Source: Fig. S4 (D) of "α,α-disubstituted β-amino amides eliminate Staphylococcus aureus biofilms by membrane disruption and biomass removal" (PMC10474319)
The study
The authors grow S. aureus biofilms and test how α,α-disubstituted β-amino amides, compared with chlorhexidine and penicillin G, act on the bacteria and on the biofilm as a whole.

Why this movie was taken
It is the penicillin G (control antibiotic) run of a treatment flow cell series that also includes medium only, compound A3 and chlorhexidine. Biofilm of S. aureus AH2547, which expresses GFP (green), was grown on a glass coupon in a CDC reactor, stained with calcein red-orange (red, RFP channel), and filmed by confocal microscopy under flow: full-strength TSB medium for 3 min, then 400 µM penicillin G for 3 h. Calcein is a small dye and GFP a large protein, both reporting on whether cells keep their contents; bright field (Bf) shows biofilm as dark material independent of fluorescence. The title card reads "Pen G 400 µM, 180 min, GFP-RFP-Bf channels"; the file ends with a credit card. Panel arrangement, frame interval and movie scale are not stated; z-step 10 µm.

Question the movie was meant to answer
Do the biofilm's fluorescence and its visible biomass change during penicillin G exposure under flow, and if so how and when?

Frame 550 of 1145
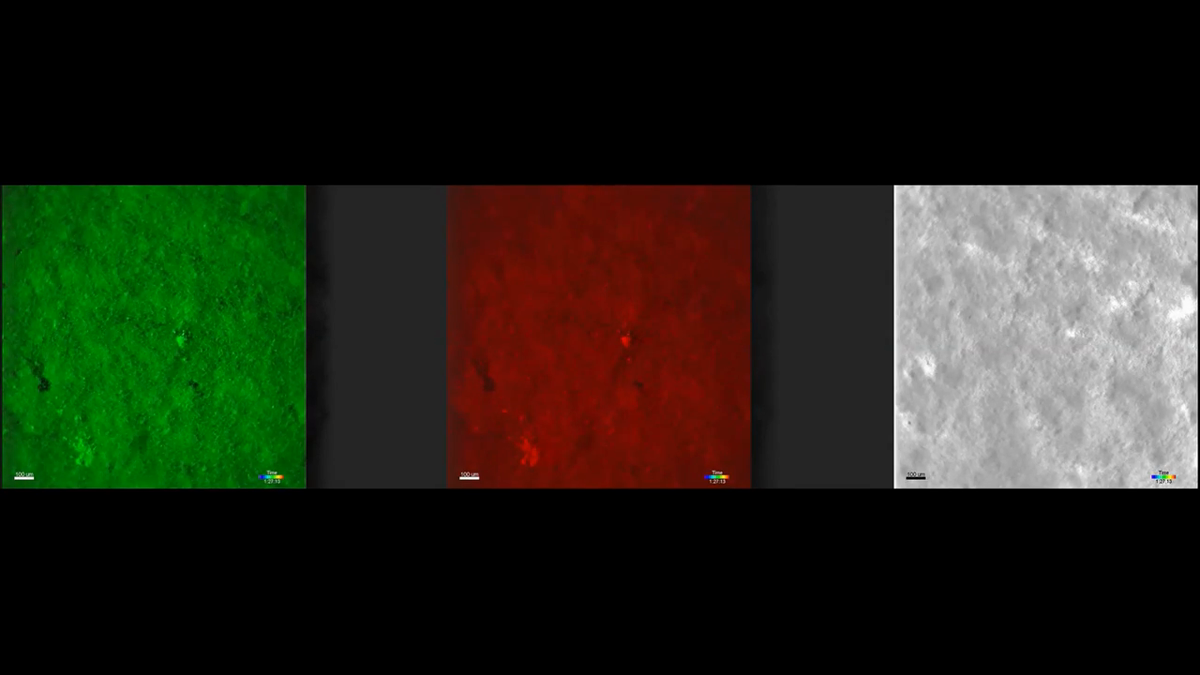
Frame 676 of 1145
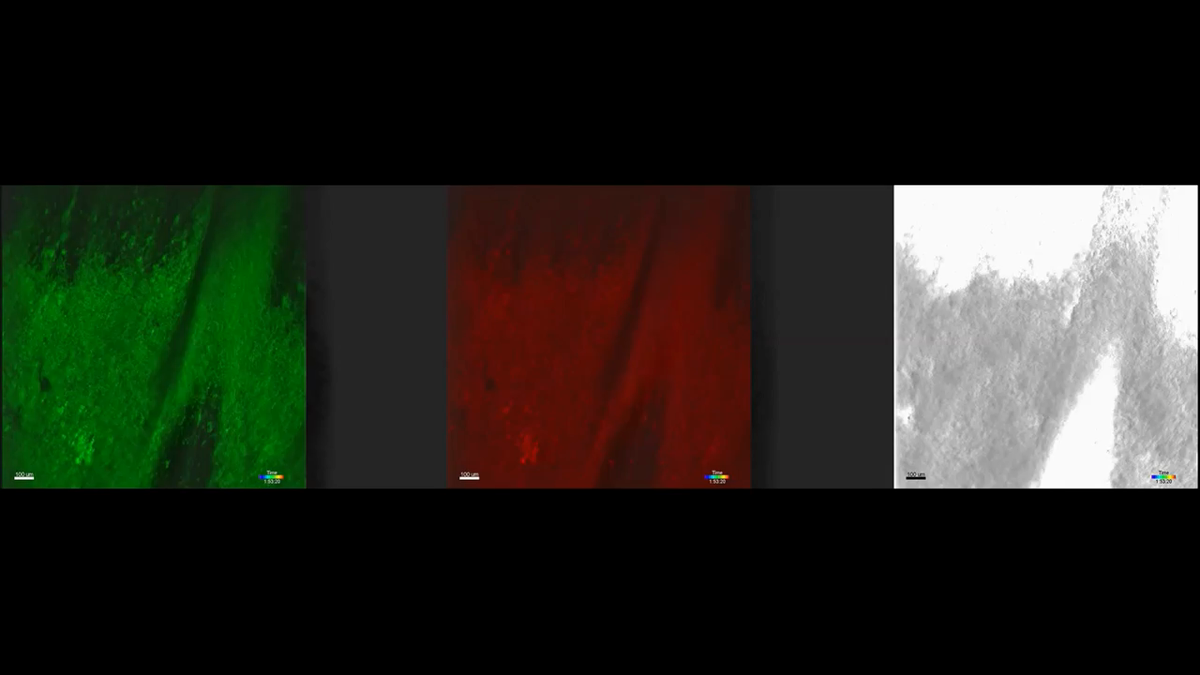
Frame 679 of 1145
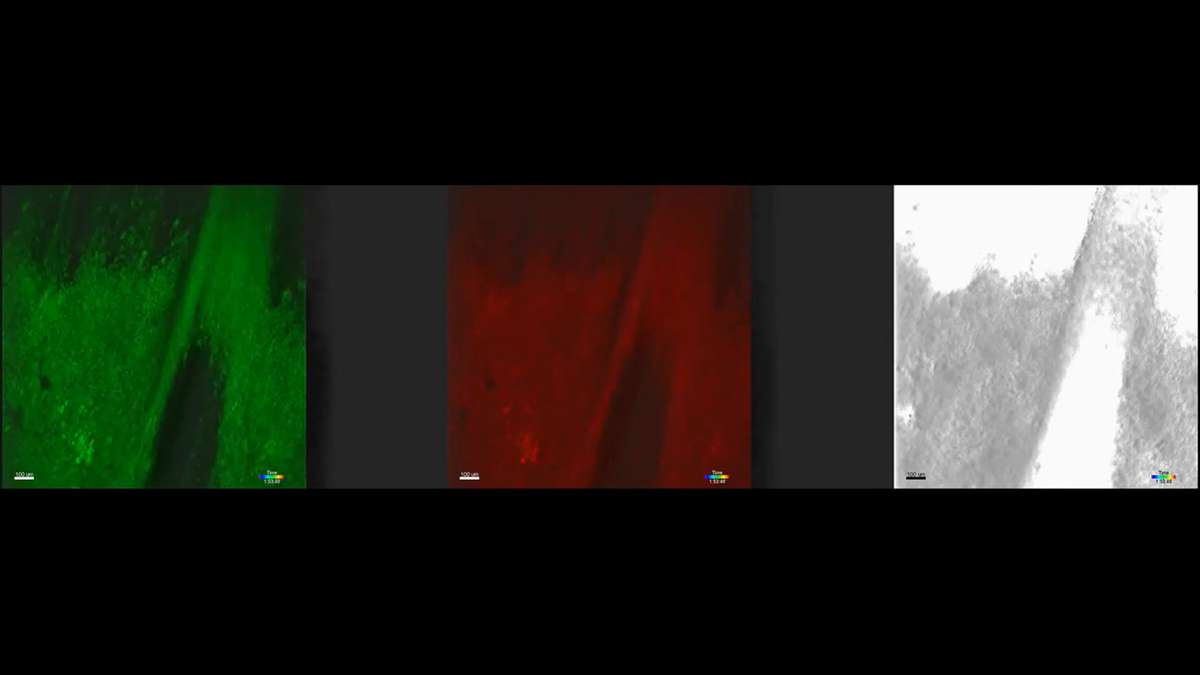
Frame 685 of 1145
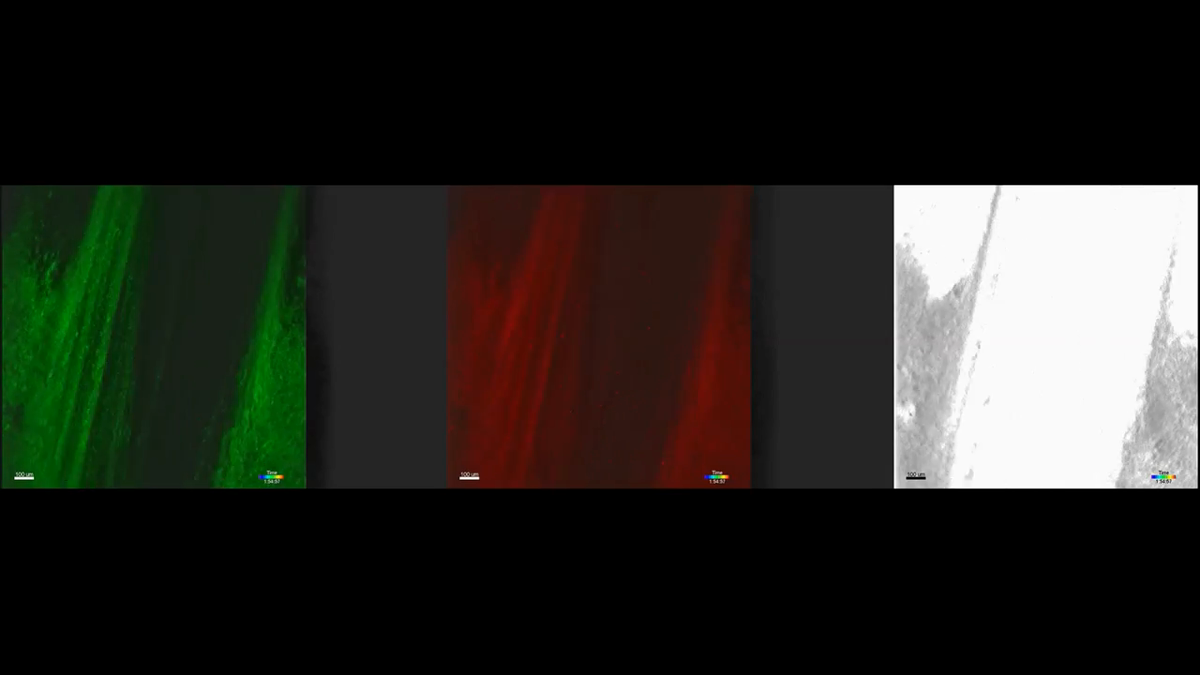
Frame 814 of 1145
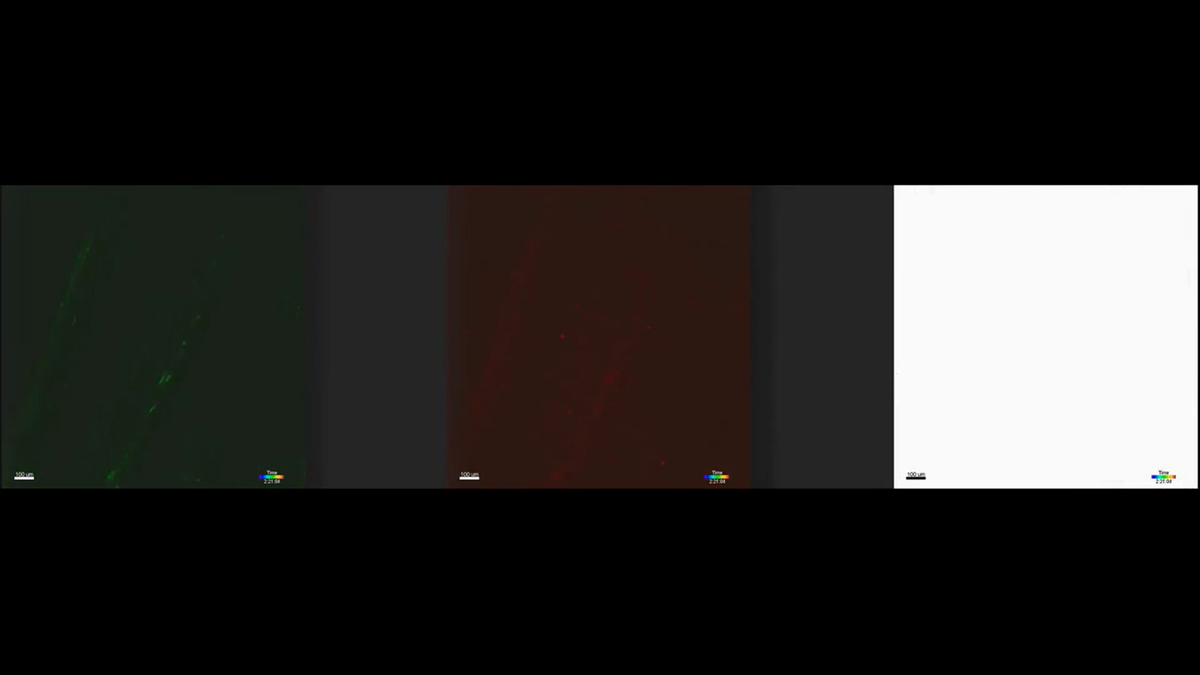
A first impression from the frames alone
A fluorescence band may mark hidden delamination before bright field shows the tear. Oblique dark bands appear in both fluorescence channels (clear at 616 and 645) while bright field still shows continuous biomass there, only somewhat smoother. By 675 a wedge has opened in the same general region, along a similar axis. The early bands shift quickly and may be shadows of loose strands, but the persistent one could be a blister or fold lifting off the glass out of the focal range (inference). If so, fluorescence depth would predict where the sheet fails minutes ahead.

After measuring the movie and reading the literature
Dark stripe before tearing: perhaps only a shadow
In one movie of a penicillin-treated bacterial film, a dark stripe lay for about nine minutes over the place where one tear later began; it may be the shadow of loose film above rather than hidden lifting, which the movie cannot rule out, and the bright-field picture darkened there too.

The test that would decide, film height under the stripe, cannot be run: the movie has no z-stacks and the Methods give no projection mode. My positive control for a shadow also failed: a visible strand in the medium control did not dim GFP at its own pixels. What follows is one stripe in one tearing movie.

The penicillin G film peels away in sheets at about 98-120 minutes. Oblique dark stripes in GFP and calcein are real. Several cross the film at frames 587-609; one persists from about 613-617 until the wedge opens at about 659, some 9 minutes later. At 645 GFP is 0.53 of its earlier value inside and 0.91 beside it, and calcein falls alike. The wedge's first pixels lie at the left edge of the stripe's foot, which fills 10-12% of the lower strip.

Two parts of the claim fail. Bright field is not silent: it darkens in the stripe in 4 of 4 frames tested, beyond all displaced comparison masks. And the stripe did not come before tearing in the field, which had begun at the top by about 605.

Loose biofilm shading the film is my preferred cause, at about 55%. In 4 of 4 sampled frames the transient stripes' pixels regained brightness in 1.6-3.3 minutes. Bright-field pattern in the mid and upper stripe partly keeps its place. One landmark stayed visible in 2 of 3 frames when covered. Loose ribbons appear later.

Much speaks against it. Within the stripe bright-field correlation is 0.34-0.50 against 0.57-0.77 outside, and GFP texture is nearly lost. The right-hand control block kept 0.81-0.86, above any stripe block. Pixels uncovered at 661-665 did not regain their texture. The stripe was nearly stationary at 617-645 and moved only afterwards. Transient stripes passed close to both upper tears. By 675 more stripe pixels were lost than outside pixels, though this reversed by 683 in 3 of 4 frames. Lifting therefore stays possible, at about 25%.

None of the 3 other movies tears, so prediction is untestable. The paper reports only erosion and complete dispersal; Fig. 6 skips from 60 to 120 minutes. The nearest paper opened, on Candida, already shows edge flaps and lift-off wrinkles by side view. What remains new is a single coincidence without a proven cause.

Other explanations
(a) Local lifting, fold or blister at the band (first reader), about 25%. For: lost GFP texture, BF decorrelation in the band, 617-645 stationarity, texture not regained after uncovering, wedge at the band's foot. Against: BF darkens at once, brightness returns in first-wedge pixels before clearing (though a bright rolled flap could cause that). A vertical lift could keep the BF pattern; no lifted-film reference exists. After the wedge opens, folding and peeling are visible.
(b) Mixture, about 13%: a flap attached to a peel front just below the field shades film ahead of it. For: the wedge enters from the lower edge. Not separable here.
(c) Local lysis or leakage of dye and GFP, about 3%. Against: transients reverse in minutes; both channels fall alike.
(d) Focus drift, bleaching or display scaling, about 4%. Against: local oblique edge, in/out compared within one frame, left-hand landmarks fixed.

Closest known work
Nearest: PMC2647545 (opened, passages), Candida albicans biofilm under flow: detachment first visible at edges as wavy flaps, later wrinkles that from the side were places displaced from the surface. Same: flaps and lift-off marking detachment. Differs: fungus, no drug, side views and sections prove lift; no dark fluorescence band. 
PMC9208754 (opened, passages): Pseudomonas aeruginosa under flow buckles off its substrate, shown in confocal sections. Differs: growth-driven, over hours, no tearing forecast.
PMC10474319 (source, opened): same movie, end result only.
PMC5658628 (abstract in search only): staphylococcal transfer under shear by cohesive failure; different assay.
PMC8468346 (opened, passages): review of flow platforms; lists S. aureus streamers (Kim 2014, not opened).
Nine searches (36 plus none beyond these; eight calls in all) found no confocal fluorescence shadow used to forecast tearing. Left as new: only an unproven, single-event coincidence of a fluorescence band with a tear site.

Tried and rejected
Shadow test by GFP texture: inconclusive. It fell in transient bands too (0.31-0.62 in, 0.62-0.89 out at 593-609); after passage it rose in 3 of 4 (0.54 to 0.65, 0.50 to 0.55, 0.48 to 0.67) and fell in 1 (0.42 to 0.17). Recovery test after 661-665: against shadow; at 669 recovered and never-covered pixels were equal (0.16-0.19 against 0.11-0.17), but the right-hand subset was mixed. Control strand as positive control: failed. Pixel-wise BF against GFP correlation: weak, 0.12-0.30. Prediction score: by 675, 31-43% of band pixels lost against 7-18% outside, in 4 of 4 frames; by 683 reversed in 3 of 4 (0.47-0.57 against 0.61-0.65) and about equal in 1 (0.61 against 0.58); one event, not independent trials. Not run: shift search confined to the band during 617-645. Cannot be run: z-height, replicate tearing movies.

